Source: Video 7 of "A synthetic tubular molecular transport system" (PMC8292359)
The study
The authors build hollow filaments from DNA origami in vitro (no cells). Barrel subunits, each about 64 nm long, are joined end to end and both filament ends are capped. Some barrels are loaded with a small DNA rod, the "piston", about 40 nm long, first docked inside and then released by adding invader DNA strands. The authors examine how pistons behave inside the tubes.

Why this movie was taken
It belongs to the experiments with an applied electric field. Filaments are held on a coated coverslip by biotin-neutravidin in a flow chamber with platinum electrodes; in these experiments the field direction was inverted every 5 s. Single-molecule TIRF microscopy, two channels merged: red is Cyanine-5 on the barrels (the filament), green is Cyanine-3 on the pistons. The movie contains released pistons and is a single panel, played in real time; each camera pixel is 130 nm. No clock or field indicator is visible in the two frames seen, and the field axis in the image is not stated.

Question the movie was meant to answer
Does an applied electric field affect the pistons inside the filaments, and if so, how?

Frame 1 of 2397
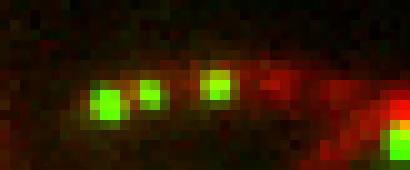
The system is a synthetic, cell-free transport line: DNA-origami barrels, each about 64 nm long, join end to end into a hollow tube, and short DNA pistons sit in its lumen. Once invader strands displace the docking strands, a piston should be free to diffuse along the bore, confined by the wall and end caps. DNA is negatively charged, so a field along the tube should add directed drift toward the anode. Reversing it every 5 s tests this, because driven pistons should switch direction in step, whereas purely diffusing ones should wander independently.

In this frame, three Cyanine-3 pistons lie in a row along a gently curved Cyanine-5 filament, roughly 0.6 and 0.9 µm apart, so many barrels separate neighbours. They occupy one half, while the barrel signal continues several hundred nanometres or more past the last piston, leaving a stretch of apparently empty track. Each spot is blurred by diffraction well beyond the 40 nm piston, so its size says nothing about motion. The brightest could hold more than one piston, though dye number or illumination could also explain it. A second, brighter filament runs obliquely nearby, with piston signal beside it.

One frame cannot show whether the pistons are mobile, or whether their one-sided distribution reflects the field or chance.

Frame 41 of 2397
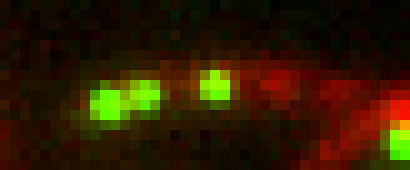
The pistons stay almost where they were, with no long run along the tube. The middle one first creeps about 65 nm toward its neighbour on the empty-track side, then near frame 29 steps back about one camera pixel (roughly 130 nm, or two barrel lengths) toward the end piston and holds there. Its gap to the end piston narrows from about 0.65 to 0.5 µm. In the same frames the piston beside the empty track also shifts the same way, but by only 30-50 nm, while the end piston does not move, so drift of the whole filament is an unlikely cause. The barrel picture cannot help here, because one still image is repeated in every frame.

A short diffusive step followed by a pause, perhaps at a sticky spot or barrel junction, would fit. The small matching shift of its partner also leaves room for a weak shared pull, with both pistons soon stopped; one such coincidence cannot decide between them.

A faint Cyanine-3 spot also appeared briefly about 0.7 µm off the filament, then vanished, probably unbound piston or labelled strand passing near the surface.

The field's state here is unknown.

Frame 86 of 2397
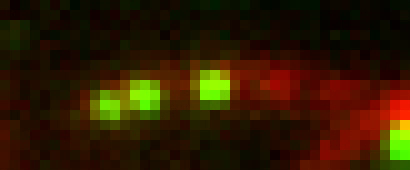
All three pistons stay parked in the filament, and the main change is a loss of Cyanine-3 signal from the one at the end of the row. That piston keeps its brightness for roughly the first half of the interval, then falls over the next stretch to a clearly dimmer level that persists, with its centre shifting by no more than a fraction of a pixel. Its neighbours barely dim, so a general drop in illumination or focus is unlikely.

Partial bleaching or dark-state entry among several dyes is the likeliest cause. If two pistons overlapped there, one could instead have bleached or left, but no new spot appears along the tube and the middle piston does not brighten to suggest an arrival.

The middle piston holds the position it reached earlier, supporting a pause after a short step. With no further shared step, these pistons give no clear field response. They may be stuck, or the field off or poorly aligned; a steady pull holding both mobile pistons against stops at this side would look the same.

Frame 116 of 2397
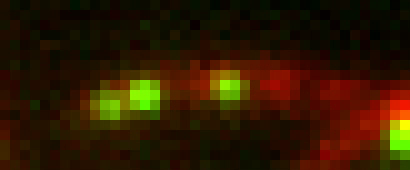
The piston beside the empty track steps away from its neighbours, which shows that it is not permanently stuck. First it loses much of its Cyanine-3 signal abruptly while staying in place. It holds that dimmer level for a while, then shifts about 150-200 nm along the filament, or two to three barrel lengths, within a few frames. Its gap to the middle piston widens from about 0.9 to 1.1 µm.

Because the shift comes after the dimming and brings no further loss of signal, it is probably real motion rather than bleaching moving the centre of a blended spot. The dimming itself is most likely bleaching of some dyes; if a second piston left, it does not reappear along the tube.

The middle piston stays put and the end piston only flickers, so the filament as a whole has not drifted. Transient sticking broken by short diffusive hops would fit. A field acting on one freed piston remains possible, but a single unshared step cannot show it.

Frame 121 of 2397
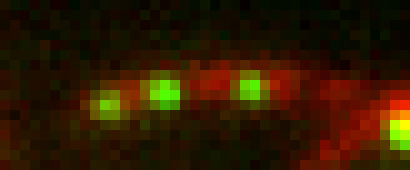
Two pistons now run the same way along the bore almost together, the first clear sign of a shared drive. Within about three frames the middle piston advances roughly 260 nm and the one beside the empty track roughly 300 nm, four to five barrel lengths each, both toward that track. The middle piston then holds its new position. They stay about 1.1 µm apart, so one cannot be pushing the other. The end piston stays in place and the neighbouring filament's piston shifts by no more than about half a camera pixel, which rules out stage drift.

Matched direction, timing and distance are what a field pulling negatively charged DNA would produce, probably placing the anode on the empty-track side. The earlier lone step, which I leaned toward calling a diffusive hop, may have been the start of this drive, with the middle piston freeing itself later. The end piston stays behind, probably stuck. Coincident diffusion is less likely but still possible; a joint reversal would be the decisive test.

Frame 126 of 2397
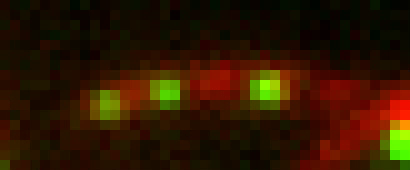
The piston beside the empty track makes a third advance in the same direction. It moves about 200 nm, roughly three barrel lengths, within the first three frames, then nearly holds. The middle piston barely moves and the end piston stays put, so the leading gap widens from about 1.1 to 1.3 µm and drift of the whole filament is again ruled out.

Three successive moves one way, with no step back, fit a sustained pull better than free diffusion, but this last step was not shared. A field should pull both pistons, so the middle one has probably stuck again while its neighbour kept going. Unequal sticking would thus explain fast steps broken by pauses. A biased run of chance hops remains possible.

The neighbouring filament's piston also appears to shift by about one camera pixel, though cropping at the image edge makes its path uncertain. No reversal has appeared yet.

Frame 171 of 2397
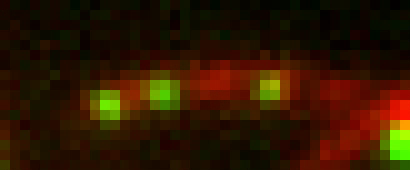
After their run, the pistons are parked again. Over these 45 frames, none moves more than a fraction of a camera pixel along the bore, whereas the earlier steps took only a few frames. The leading piston has stopped where the barrel signal fades just ahead, so an end cap or a defective joint may be blocking it. The middle piston has no such limit in view and probably sticks to the wall. Alternatively, the drive may have weakened or switched off. No piston steps back, so the reversal test is still unmet.

Only Cyanine-3 emission changes. The leading piston keeps its brightness for about two thirds of the interval, then drops to a lower level without moving. The end piston fluctuates and finishes much brighter. That recovery argues against my earlier suggestion that permanent bleaching dimmed the end piston; reversible dark states, or small height changes in the TIRF field, fit better.

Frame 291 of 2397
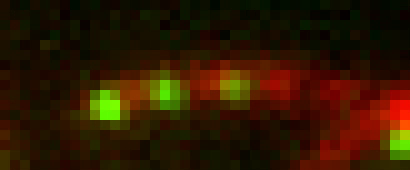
The two mobile pistons now reverse together, which meets the reversal test and strongly supports field-driven transport. After a hold, both run back toward the end piston within about 20 frames, the leading one by roughly 700 nm and the middle one by roughly 250 nm. They park near their pre-run positions for about 70 frames, then both advance again by roughly 280 nm. The end piston stays in place, so the tube is not drifting.

The paired moves start about 80 frames apart, counting the earlier joint run, consistent with a regularly inverted field pulling negatively charged DNA toward the alternating anode. Independent diffusion would rarely produce this timing.

The middle piston shuttles between nearly the same two positions, so local barriers, perhaps imperfect barrel joints, probably stop it; this weakens my suggestion of simple wall sticking. The end piston may be still docked, stuck or blocked.

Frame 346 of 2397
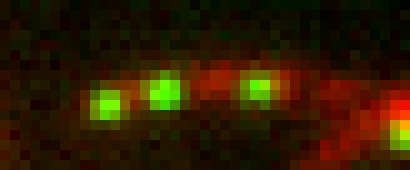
The field stroke toward the empty track continues, and only the leading piston follows it. It runs about 200 nm farther within the first nine frames, then parks for most of the interval. The middle piston holds at its forward stop, so the gap between them widens from about 0.9 to 1.15 µm. The earlier forward stroke had the same sequence: a shared step, then the leader alone. That repetition supports a fixed barrier stopping the middle piston rather than random sticking. A final shift of about 80 nm by the leader is too small and recent to interpret.

No reversal occurs, as expected if the field inverts about every 80 frames, because this stroke began shortly before the interval.

While parked, the leader's Cyanine-3 signal recovers strongly, and the middle piston brightens later, also in place. No other spot disappears to suggest an arrival, so reversible dark states or height changes in the TIRF field are likely. My earlier attribution of the leader's dimming mainly to bleaching now looks wrong.

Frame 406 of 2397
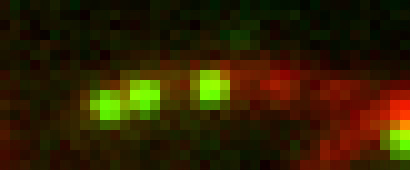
The forward stroke finishes, then the field reverses it. The leader first completes the advance it had just begun, gaining about another 120 nm to its far stop. Both mobile pistons then run back toward the end piston: the middle one by about 250 nm and the leader by about 740 nm, nearly repeating the first return. Both arrive within about 30 frames of the interval's start and then hold, again roughly 0.5 and 0.9 µm from their neighbours, while the end piston stays put. The return comes about when an 80-frame inversion predicts, strengthening the case for electrophoretic pull on charged DNA.

The middle piston starts back while the leader is still at its forward position, so the leader probably has to escape a local trap before the field can move it. Once free, it is fast: its Cyanine-3 signal smears along the tube mid-run, as expected for movement during one exposure. Returning to the same stops supports fixed barriers.

The neighbouring filament's piston also shifts about one camera pixel, somewhat later, but it is cropped.

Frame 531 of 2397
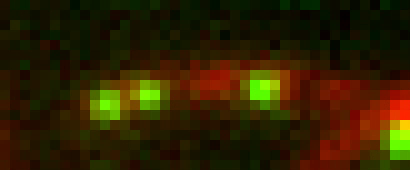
The field completes another forward stroke and begins the next return. Both mobile pistons wait at their rear stops, then run toward the empty track, the middle one by about 270 nm and the leader by about 550 nm. Both hold for some 40 frames. The leader alone then gains roughly another 180 nm, again reaching a gap of about 1.3 µm, so the forward stops recur, as fixed barriers in the bore would predict.

By the end the middle piston has jumped back about 240 nm while the leader is still forward, opening the gap to about 1.5 µm. This start came about 80 frames after the forward one, consistent with 5 s inversions. The leader lagged in the previous return too, so it probably has to escape a trap at its forward stop, which an end cap or faulty barrel joint could form; the middle piston evidently releases more easily.

The end piston still does not respond, so drift of the whole filament does not explain these runs, and both runners keep to the line of the barrels, which argues against sideways bending.

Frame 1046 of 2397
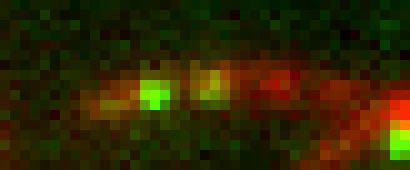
The field keeps shuttling the same two pistons: after about three more cycles the stroke has not faded, so the bore stays open and the drive holds steady. In the latest cycle, about 170 frames long as two 5 s half-cycles predict, both pistons advance from their rear stops, the middle one by about 270 nm. The leader continues alone, about 700 nm in all, and the gap again reaches about 1.3 µm before the return. These recurring stops favour fixed barriers in the tube.

The leader lagged in the return opening this cycle, but in the latest one it is already back while the middle piston is only about halfway. Either can release first, so my claim that the middle one escapes more easily was too strong; escape from these traps is probably random.

The end piston never moves, and its Cyanine-3 almost disappears over the last 40 or so frames. No new spot appears, so bleaching or a dark state is likelier than escape. The leader also stays dim through the cycle, probably from lasting dye loss, yet still runs.

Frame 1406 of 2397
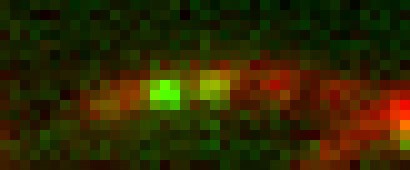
The field keeps driving the same two pistons with no loss of stroke, so after roughly two more cycles neither has jammed or escaped. In the latest full cycle the middle piston again shuttles about 270 nm and the leader about 700 nm between unchanged stops, supporting fixed barriers in a stable bore. Forward starts stay close to 160 frames apart, near frames 1117 and 1277, as two 5 s half-cycles predict.

The order of release still varies. The leader started slightly first in the earlier forward stroke; the middle piston then led the next return by some 60 frames and the following forward stroke by a few; the last return was nearly simultaneous. That supports chance escape from traps, with the leader more often the one delayed.

At the end the middle piston has jumped forward alone, closing the gap to the waiting leader to about 0.65 µm. This comes only about 45 frames after both returned, when no forward stroke is due, so it is probably a thermal hop against the field rather than a driven run.

The end piston's faint Cyanine-3 flickers in place, so it remains stuck or docked.

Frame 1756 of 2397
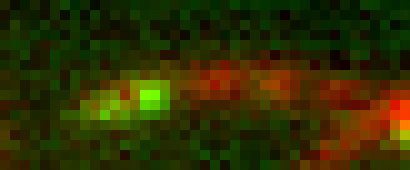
The field drives one more full cycle, then the pistons stop keeping its schedule. The middle piston runs forward near frame 1441, back near 1529 and forward again near 1625, each about 250-300 nm. The leader makes the same runs, lagging by about 35 frames on the return, then moves forward from about 1609. Near frame 1641, while it is at an intermediate stop, most of its remaining Cyanine-3 disappears within a few frames, probably bleaching. A very faint signal afterwards lies at its far stop, so it probably finished the run.

The next return should come about frame 1690-1700, and it fails. The middle piston makes only short rearward visits, near 1705, 1715, 1745 and 1757, each broken by a hop forward, where earlier it held at the rear for half a cycle. The faint leader signal does not come back. Thermal hopping with a weak or absent field bias would explain both; a trapped leader could explain its own stay, but not the loss of rhythm in its partner.

A Cyanine-3 spot briefly appeared about 0.4 µm off the filament, probably loose label rather than an escaped piston, since the leader's faint signal persists.

The end piston brightens only slightly, while the display gain is rising, so this says little about dye recovery.

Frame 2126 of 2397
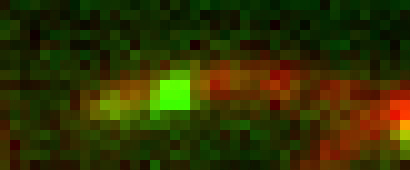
The middle piston still moves within its usual segment of bore, but no longer like a two-stop shuttle. It holds forward from about frame 1769 to 1837 and at the rear for only about 30 frames, then spends most of its time near the forward stop. From there it makes short visits back of roughly 200 nm, near 1890, 1927, 2007 and 2073, each lasting only a few to about a dozen frames and at uneven spacing. Confined hopping with a weak or absent field bias fits best. Over the part after about 1850 it is forward equally often whichever way the old schedule would have pushed it, so faster inversion is not needed. The unchanged range still supports fixed barriers.

The leader's very faint signal stays at its far stop until about frame 1950 and ignores the middle piston's stay at the rear, so no shared drive is visible. After that the faint signal spreads back along its segment, as an undriven piston freed from its stop might do, though loose label could mimic it.

The middle piston's Cyanine-3 is brighter than before even allowing for rising display gain, and it fluctuates, probably from dye recovery or height in the TIRF field. A joining piston is less likely, as no approach is visible. The faint end piston stays put to within about 70 nm.

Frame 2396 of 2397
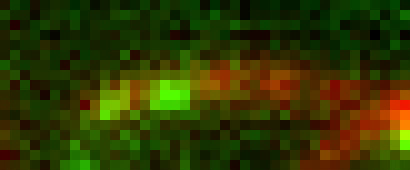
The middle piston still hops inside its usual stretch of bore, but nothing in its timing follows the earlier field schedule. From about frame 2145 to 2333 it stays near its forward stop, wavering by 150-200 nm. It then makes short visits of roughly 150-200 nm toward the end piston, near 2339 and again near 2373-2381, and is forward again within about a dozen frames each time. A stay longer than two 80-frame half-cycles, followed by such quick round trips, fits thermal hopping with a weak or absent bias. It also makes my earlier idea of faster inversion less likely.

Near frame 2217 its Cyanine-3 falls to about half in one step and stays there. Loss of some dyes is the simplest cause, since no spot leaves along the tube.

Faint Cyanine-3 also appears in the leader's part of the bore, most clearly near frame 2329 about 0.7 µm from the middle piston, well behind its old far stop. It may be the leader wandering undriven, but loose label passes nearby in several frames, so I am not sure. The end piston brightens a little in place, partly because the display gain rises.

Overall, the paired, repeatedly reversing runs earlier are strong evidence that a field drives pistons along the bore. This late stretch, without a field readout or a reliable partner, adds none.

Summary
The hollow barrel filament confines charged DNA pistons to its bore, where an alternating electric field can pull them back and forth. Near frame 29 the middle piston and the leader made a small joint shift toward the end piston. The leader then stepped forward near frame 109, and the middle piston joined by about frame 119. Until about frame 1690 the middle piston made ten forward strokes of roughly 270 nm, usually holding for about half a cycle at each stop. The forward starts recur about every 166 frames. The leader travelled 700-750 nm on the same schedule, with its own intermediate stops, often lagging on the return. It lost Cyanine-3 in steps and became very faint near frame 1641, probably staying at its far stop until about 1950. The end piston never travelled, probably still docked, stuck or blocked. After about frame 1700 the middle piston lost the rhythm and came to favour its forward stop, with short, irregular visits away. Barrel motion cannot be judged, because the barrel picture is one still image repeated throughout.

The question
Yes: the field very probably pulls released pistons along the bore and reverses their direction when inverted. Two separate pistons switch direction together from frame 109 to about 1625. In expected forward half-cycles the middle piston is forward 93% of the time, and in expected rear half-cycles 6%. In the companion field movie (Supplementary Movie 6) another piston reverses on the same frame schedule, whereas pistons in field-free movies 2 and 3 wander irregularly; independent diffusion is thus very unlikely. The stationary end piston excludes drift. A published commentary on this study also describes field-powered piston motion (PMC8429550). The period, if it equals two 5 s half-cycles, implies about 16-17 frames per second. No field readout or axis confirms phase or polarity. Pull on negative DNA is likely; electro-osmotic flow could contribute.

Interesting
1. The middle piston repeatedly stops at the same two places, far from visible neighbours, and the leader at several. Faulty barrel joints, or unlabelled or bleached pistons, could block the bore. I am fairly confident that barriers exist, but not what they are. Electron microscopy of the same filaments, and stronger fields, could test this.

2. The rhythm fails at about frame 1700, ten 166-frame cycles after the small joint shift near frame 29. After about 1850 the middle piston is forward about 86% of the time whichever way the schedule would push it. The piston in Supplementary Movie 6 loses its full shuttling at about the same frame, so the field was probably switched off, leaving thermal hopping over an uneven energy landscape. The brief off-schedule hop near frame 1405 shows that such hops also occur against the drive. Recording field current alongside position would settle it.

3. Some parked pistons dim and recover, as the end piston did at frames 130-200 and the leader at 285-320, which favours reversible dark states or height changes in the TIRF field, with moderate confidence. Other losses last (leader near 585 and 1641, end piston near 1017, middle piston near 2217) and look like stepwise bleaching. Display gain rises about threefold through the movie, so slow late brightening is not good evidence of recovery. Varying laser power and oxygen scavenging, and adding a second piston dye, would help.

